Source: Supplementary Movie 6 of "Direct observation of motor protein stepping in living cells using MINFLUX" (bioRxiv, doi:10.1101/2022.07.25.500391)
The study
The authors set up MINFLUX, a method that localises one fluorophore by scanning a donut-shaped laser beam around it, to track single kinesin-1 motor proteins on microtubules in fixed and living cells.

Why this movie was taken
It replays one 2D track from a living human U2OS cell treated with Taxol (10 µM, from one hour before imaging) to stabilise microtubules. The cell expresses Halo-K560, a truncated human kinesin-1 (KIF5B 1-560) lacking cargo binding and auto-inhibition. The HaloTag is on the N-terminal motor domain and is sparsely labelled with the dye JF646, aiming for at most one dye per motor dimer. This is a plot of positions, not a camera image: the black line joins successive localisations; the red dot appears to mark the current one (not explained in the text). Microtubules are not drawn. Localisation precision is about 2 nm and temporal resolution about 1 ms. The printed clock runs from 68 ms to 782 ms in the frames supplied. Scale bar 10 nm.

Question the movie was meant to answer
How does the position of a single labelled kinesin motor change over time in a living cell, and what path does it follow?

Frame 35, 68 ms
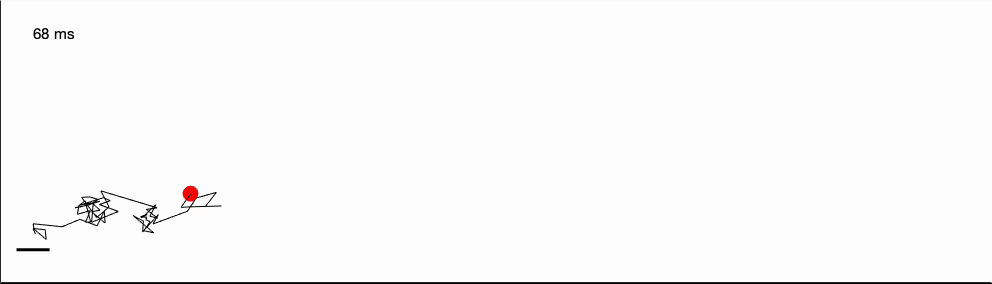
Kinesin-1 is a two-headed motor that carries cargo toward microtubule plus ends. From other work, its heads alternate hand over hand: ATP binding to the bound head docks its neck linker and swings the partner forward to the next tubulin site, so each ATP moves the dimer's centre about 8 nm while a single head travels about 16 nm. K560 keeps the heads and dimerising stalk but lacks auto-inhibition and cargo binding, so it should walk unloaded on the Taxol-stabilised microtubules at the cell's own ATP level. With the dye on one motor domain, the track should report that head's strides and dwells, including any sideways or backward moves.

By 68 ms the motor already appears to be walking. The labelled head has advanced nearly 50 nm, roughly 0.7 µm/s if the clock began with the track, in a plausible range for kinesin-1. Its positions bunch into two tangles about 16 nm apart, joined by sparse lines, as expected if the head stays bound while its partner steps and then swings quickly past it. The tangles' spread probably mixes localisation error with real head or microtubule motion. The head now lies several nanometres behind its furthest reach, too brief an excursion to call a backstep. The microtubule is not drawn, so its axis and polarity are inferred from the direction of travel.

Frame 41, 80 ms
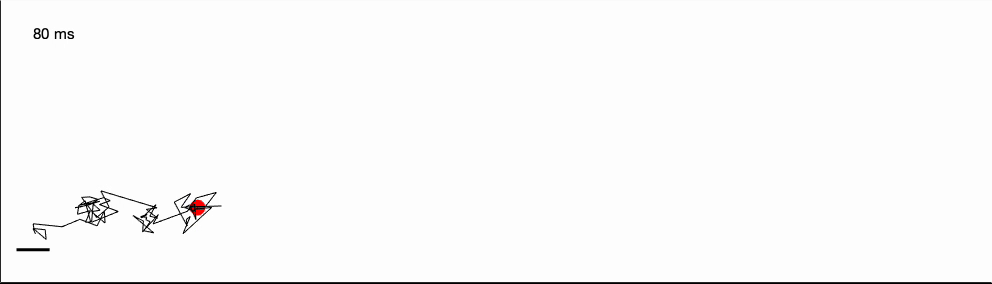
The labelled head has stopped advancing and now appears bound at a third site. Over these 12 ms its positions gather about 16 nm beyond the second tangle, matching the first spacing and strengthening the case for regular single-head strides. The point several nanometres behind its furthest reach now looks like scatter around this dwell, which argues further against a backstep.

The head does not settle at once. It first ranges about 12 nm across the direction of travel, then from about 74 ms stays mostly within a few nanometres of the new centre. One possibility is that the tethered head was still searching for its tubulin site before binding firmly; a few poor localisations or microtubule jitter could look the same.

During such a dwell the unlabelled partner probably takes its own step, binding ahead so that this head can later release, but with no dye on the partner, that step is not seen directly.

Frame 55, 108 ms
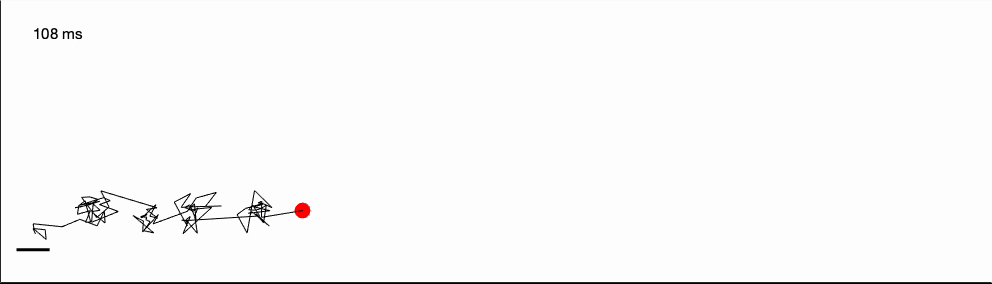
The kinesin has kept walking: the labelled head leaves its third site, dwells at a fourth and has just moved ahead again. It gains about 33 nm in 28 ms, close to two 16 nm strides and roughly 1.2 µm/s, faster than its average so far. The fourth dwell is centred nearer 20 nm beyond the third, and the newest point only about 13 nm beyond that. A lone localisation cannot show whether the head has bound there or is still in mid-swing.

The long, almost straight jump to the fourth site fits a fast forward swing, probably triggered by ATP binding to the unlabelled partner. Before it, the head shifts several nanometres sideways and slightly backward. It may already have detached, but localisation error could look the same. Because broad scatter occurs late in that dwell too, it no longer specifically supports a search on arrival.

The path remains nearly straight, with no sustained backstep or track switch.

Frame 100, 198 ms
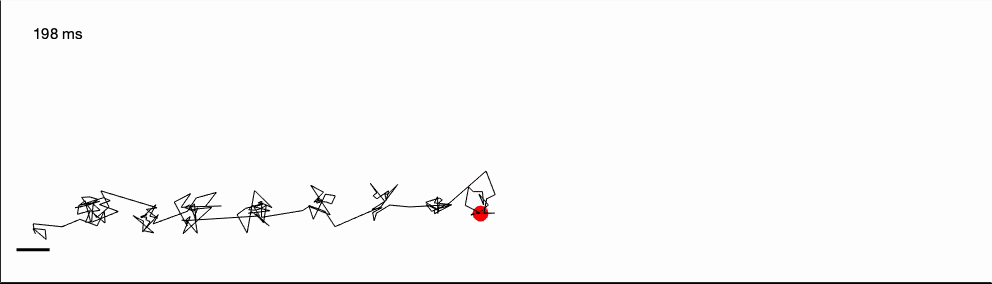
The kinesin keeps walking forward: the labelled head finishes its stride to a fifth site, then steps to a sixth, a seventh and apparently an eighth. The point at 108 ms, about 13 nm ahead, fell short of the fifth site, whose dwell centres roughly 18 nm beyond the fourth. The next two spacings are about 18 and 17 nm, close to the expected 16 nm, so the partner probably steps unseen during each dwell. Dwells vary: the fifth outlasts the seventh, as expected if random ATP binding or chemistry times each step.

Net progress slows to about 0.6 µm/s, so the earlier burst was probably chance variation. One point midway between the sixth and seventh sites could catch the head unbound mid-swing, but cannot prove it.

On reaching the eighth region, the head veers about 10 nm sideways, then returns, lying only about 13 nm ahead. It may have searched before binding; microtubule motion or poor localisation could do the same.

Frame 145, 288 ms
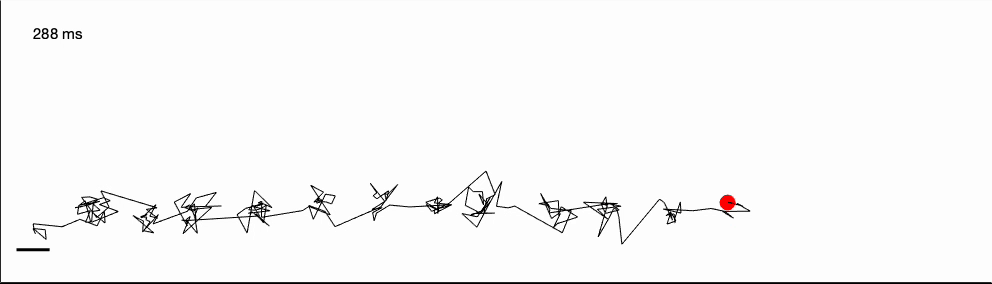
The kinesin keeps walking in the same direction: the labelled head leaves its eighth site, dwells at a ninth, tenth and eleventh, and appears to be reaching a twelfth. It gains about 75 nm in 90 ms, roughly 0.8 µm/s.

The spacings are less even now: about 22, 16 and 19 nm after the short 13 nm step into the eighth. Neighbouring short and long strides average 17-18 nm, so the motor has probably kept to the tubulin lattice while head pivoting, microtubule motion or localisation error shifted individual centres.

Late in the tenth dwell the head makes two excursions of roughly 10 nm to one side, then crosses the path and settles at the eleventh site. It may have detached and swung around its bound partner, but microtubule jitter could also contribute. The return to nearly the same line gives no evidence of a lasting track switch.

The newest points retreat about 7 nm from the furthest reach, ending near the expected site, so this is probably overshoot or scatter, not a backstep.

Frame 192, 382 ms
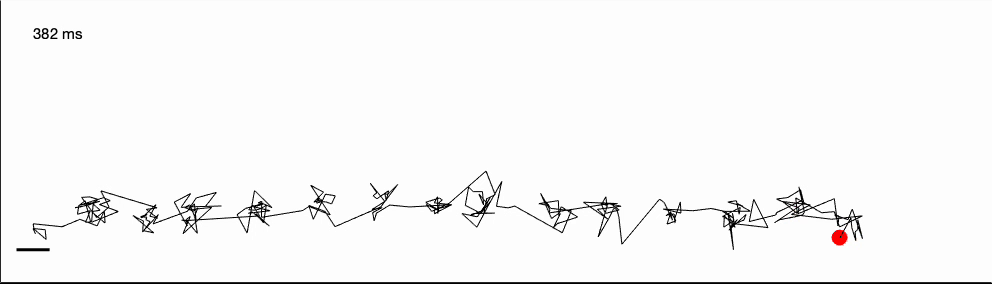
The kinesin still walks forward, but more slowly: the labelled head settles at the twelfth site, then advances to a thirteenth and apparently a fourteenth, about 18 and 16 nm apart. Net progress is about 34 nm in 94 ms, roughly 0.4 µm/s.

Two hesitations accompany these advances. Between about 311 and 322 ms a few points, with several milliseconds unrecorded among them, lie 5-14 nm ahead of the twelfth site before the head reaches the thirteenth. In other MINFLUX work an unbound head is seen about 8 nm ahead while only its partner is bound (PMC11136979), and this head may be in that state. Then, between about 343 and 348 ms, the head darts 7-21 nm ahead of the thirteenth site, returns there and goes forward again by about 363 ms. Unlike the earlier lone outliers, this is a real reversal of several points, but the visit ahead lasts only about 5 ms. It was probably a failed or weakly bound landing; a genuine brief backstep is also possible.

The newest positions lie about 6 nm to one side. That is near the spacing between protofilaments, but the head could equally be pivoting or the microtubule moving, so a sidestep is not established.

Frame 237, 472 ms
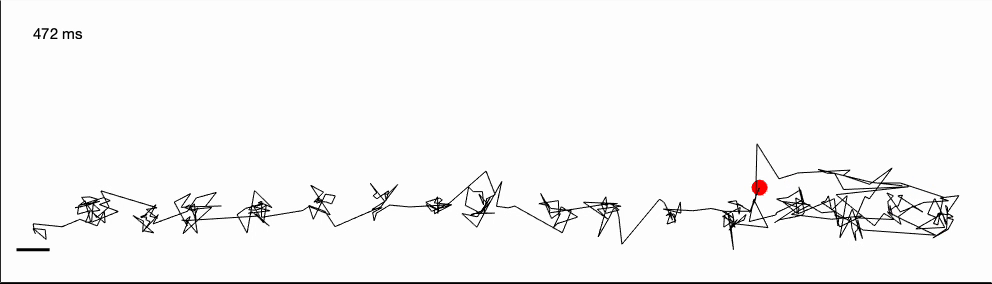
The kinesin has lost its regular forward walk: after two more advances, the labelled head runs back about 55 nm, roughly to between its twelfth and thirteenth sites. Until about 448 ms it was walking or holding its ground. It held the fourteenth site, briefly reached about 27 nm ahead, then settled at a fifteenth and a sixteenth, about 17 and 14 nm on.

Between about 448 and 472 ms it retreats along a line mostly about 10 nm to one side, shuttling back and forth and crossing the old path, and peaking about 20 nm away. The retreat averages about 2.3 µm/s, with no tight dwells like those of the forward walk. A head tethered to a fixed partner should not range this far, so ordinary backsteps fit poorly. Probably both heads bound weakly and the dimer slipped or diffused, perhaps near an obstacle. In optical-trap work on kinesin under load, fast backward moves are explained as slips from a weakly bound state with ADP on both heads (PMC7732724), though this K560 carries no cargo. Microtubule motion or a tracking error remains possible, and without a settled new dwell a lasting track switch is not shown.

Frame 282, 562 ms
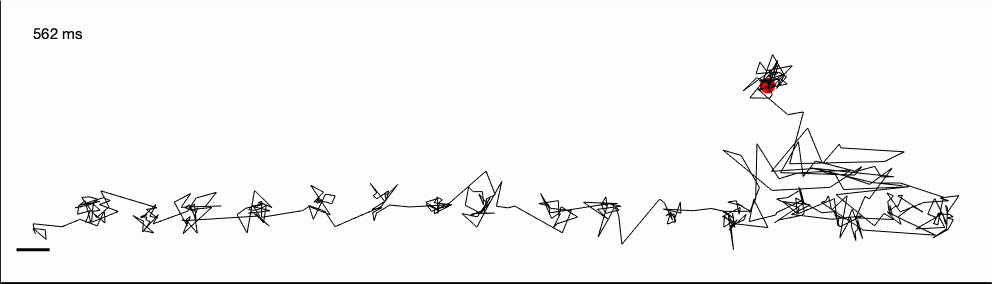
The kinesin is now held well to one side of its old track, after a loosely held phase. Until about 508 ms the labelled head keeps shuttling back and forth over some 55 nm, mostly 10-20 nm off the original path, with no stable dwell. This net-directionless motion fits a weakly bound dimer diffusing along the microtubule better than ATP-driven stepping.

The head then crosses sideways within a few milliseconds. From about 512 ms it stays in one compact cluster, roughly 40 nm from the old line and level with its twelfth to thirteenth sites. In vitro, kinesin-1 that lets go can re-engage up to 26 nm to the side, even on the opposite face of the same microtubule (PMC11009101). An offset of 40 nm is larger than that and than the microtubule's 25 nm width, so the motor has probably caught a neighbouring microtubule, as inferred for similar jumps in fixed neurites (PMC11136979). The far side of the same microtubule is not quite excluded, because the tag adds some nanometres on each side.

It has paused there about 50 ms, longer than its average time per stride but not unusual for random step timing. Until it walks, non-specific sticking, microtubule displacement or capture of another labelled motor by the tracker remains possible.

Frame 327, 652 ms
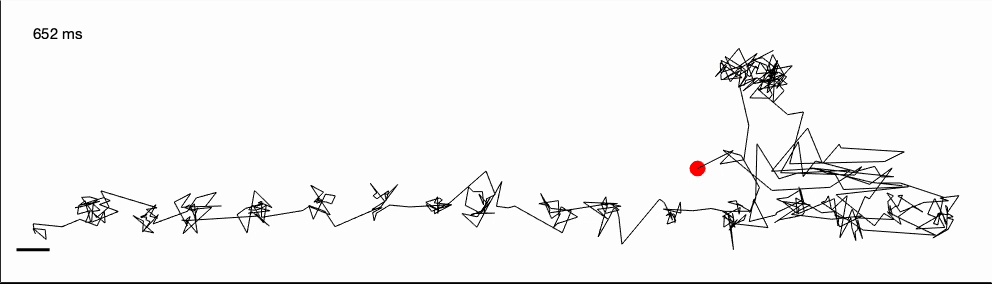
The kinesin has not started walking from its lateral site; it lets go and returns toward the old track. Between about 576 and 592 ms the labelled head shifts roughly 10-15 nm toward the start of the run, then ranges back and forth between the two positions until about 632 ms. That is mostly short of a 16 nm stride and not one-way, so it looks less like stepping than a head pivoting around its bound partner or rebinding weakly nearby. The motor was thus held near this spot for about 130 ms, but not settled at one site.

After a gap of about 10 ms without new positions, the head crosses back about 22 nm sideways between 644 and 648 ms, into the band where it had shuttled. The newest point, at 652 ms, lies further back, near the eleventh to twelfth sites but about 13 nm off their line. A transient grip on a neighbouring microtubule or another structure is plausible; fast microtubule motion or a tracking switch remains possible. Whether it has rebound cannot yet be judged.

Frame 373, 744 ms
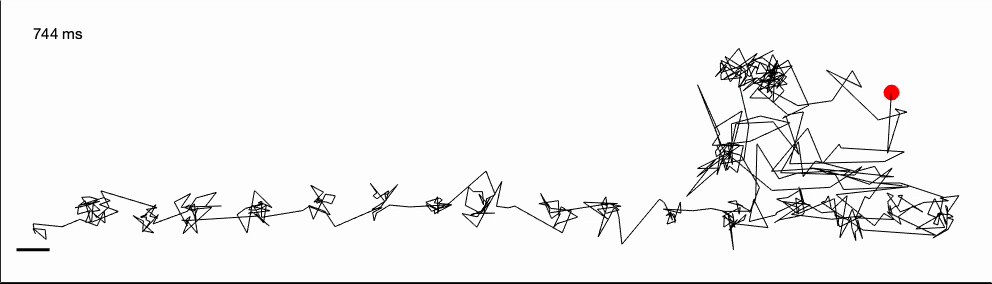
The kinesin catches briefly at an intermediate position, then loses its hold again without resuming a regular walk. From shortly after 652 ms until about 698 ms the labelled head mostly stays in one tight cluster, level with the twelfth site, about 18 nm off the old line and over 20 nm short of the lateral site. The further-back point at 652 ms was therefore only an excursion. An 18 nm offset is within the range over which kinesin-1 can rebind elsewhere on one microtubule (PMC11009101), so this hold could be on the original microtubule.

Two out-and-back excursions of about 20 nm interrupt this dwell. That is a long reach for a head tethered to a bound partner, so the hold was probably weak, though tracking error could exaggerate the reach.

Between about 698 and 720 ms few positions are recorded, drifting to the side; the head is back at the cluster near 722 ms. It then loops forward and back, reaches the lateral site's edge at about 730 ms, and within some 6 ms runs about 40 nm forward. By 744 ms it is level with the fifteenth site, about 37 nm off the old line. That run is too fast and too irregular for ordinary stepping. A loosely bound or detached dimer diffusing among nearby binding surfaces fits better; microtubule motion remains possible.

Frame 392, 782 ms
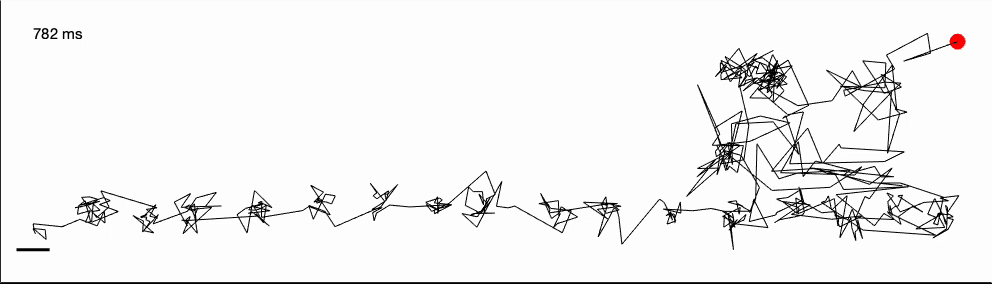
The kinesin catches loosely once more, then moves off and the track ends without a return to regular walking. From about 744 to 768 ms the labelled head stays in one region, level with the fourteenth to fifteenth sites and roughly 40 nm off the old line. It ranges some 15-20 nm back and forth there, more widely than in most walking dwells, as if weakly bound or swinging around a bound partner.

This region lies about 35 nm ahead of the lateral site, at a similar offset. That is close to two strides, so both could lie on one neighbouring microtubule, but the detour between them does not look like stepping.

Between about 768 and 774 ms the head moves over 20 nm forward in an irregular, partly reversing path, ending some 50 nm off the old line. No new position appears by 782 ms. The dimer may have detached and diffused beyond the tracker's reach; dye bleaching or simply the end of the recording would look the same, and silences of 8-10 ms also occurred earlier while the motor stayed in place.

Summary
Kinesin-1 walks by alternating its two heads, one ATP per 8 nm step of the dimer, so a label on one head should advance about 16 nm each time that head steps. Until about 448 ms the track fits this: the labelled head dwells at sixteen successive sites averaging about 17 nm apart, covers about 275 nm at roughly 0.6 µm/s, and pauses for variable times. A reversal of about 5 ms near 345 ms was probably a failed or weak landing.

Regular walking then fails. From about 448 to 508 ms the head runs back and shuttles over some 55 nm beside its old path, probably because the dimer was weakly bound and diffusing. It is then held about 40 nm to the side (about 512-644 ms), near an intermediate position about 18 nm off the old line (about 659-698 ms), and again far to the side and further forward (744-768 ms), before the track ends. The dimer may have been exploring the faces of its own microtubule and a neighbouring one, but microtubule motion or tracking error could contribute.

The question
The movie answers this partly. It is clear for the first 448 ms: the labelled head moves in discrete strides of about 16 nm along a nearly straight path, with no lasting reversal. The frames at 198 and 382 ms show this best, as compact dwells joined by sparse lines. The unlabelled partner's steps are inferred.

The later path is clear as a set of positions, with short gaps in recording, but not as a mechanism. The frames at 652 and 782 ms show back-and-forth motion, sideways crossings and irregular holds, with no return to regular walking. Without drawn microtubules, one track cannot separate a track switch from diffusion, microtubule movement or a change of tracked molecule.

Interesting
1. The motor stops walking regularly but stays nearby, shuttling roughly parallel to its path. A weakly bound, diffusive state, perhaps entered at an obstacle, could explain this; a weak state with ADP on both heads has been proposed for kinesin slips under load (PMC7732724). I am moderately confident in the loss of stepping and less so in the cause. Testing would need many tracks, displacement statistics, and microtubule-associated proteins imaged alongside.

2. The labelled head is held twice about 40 nm to the side, some 35 nm apart along the track. This could be capture by a neighbouring microtubule, since the offset exceeds one microtubule's width and the 26 nm shifts seen on single microtubules (PMC11009101); similar switches were reported in fixed neurites (PMC11136979). Confidence is low to moderate, because no walking follows and the tag adds to the apparent width. Three-dimensional tracking with super-resolved microtubules, plus a fiducial on the lattice, would separate this from microtubule motion.

3. At about 343-348 ms the head reaches up to 21 nm ahead, returns, then advances by about 363 ms. This suggests that landing can fail before firm binding. Confidence is low from one event with missing positions around it. Labelling both heads, or varying ATP in permeabilised cells, could distinguish it from a backstep.

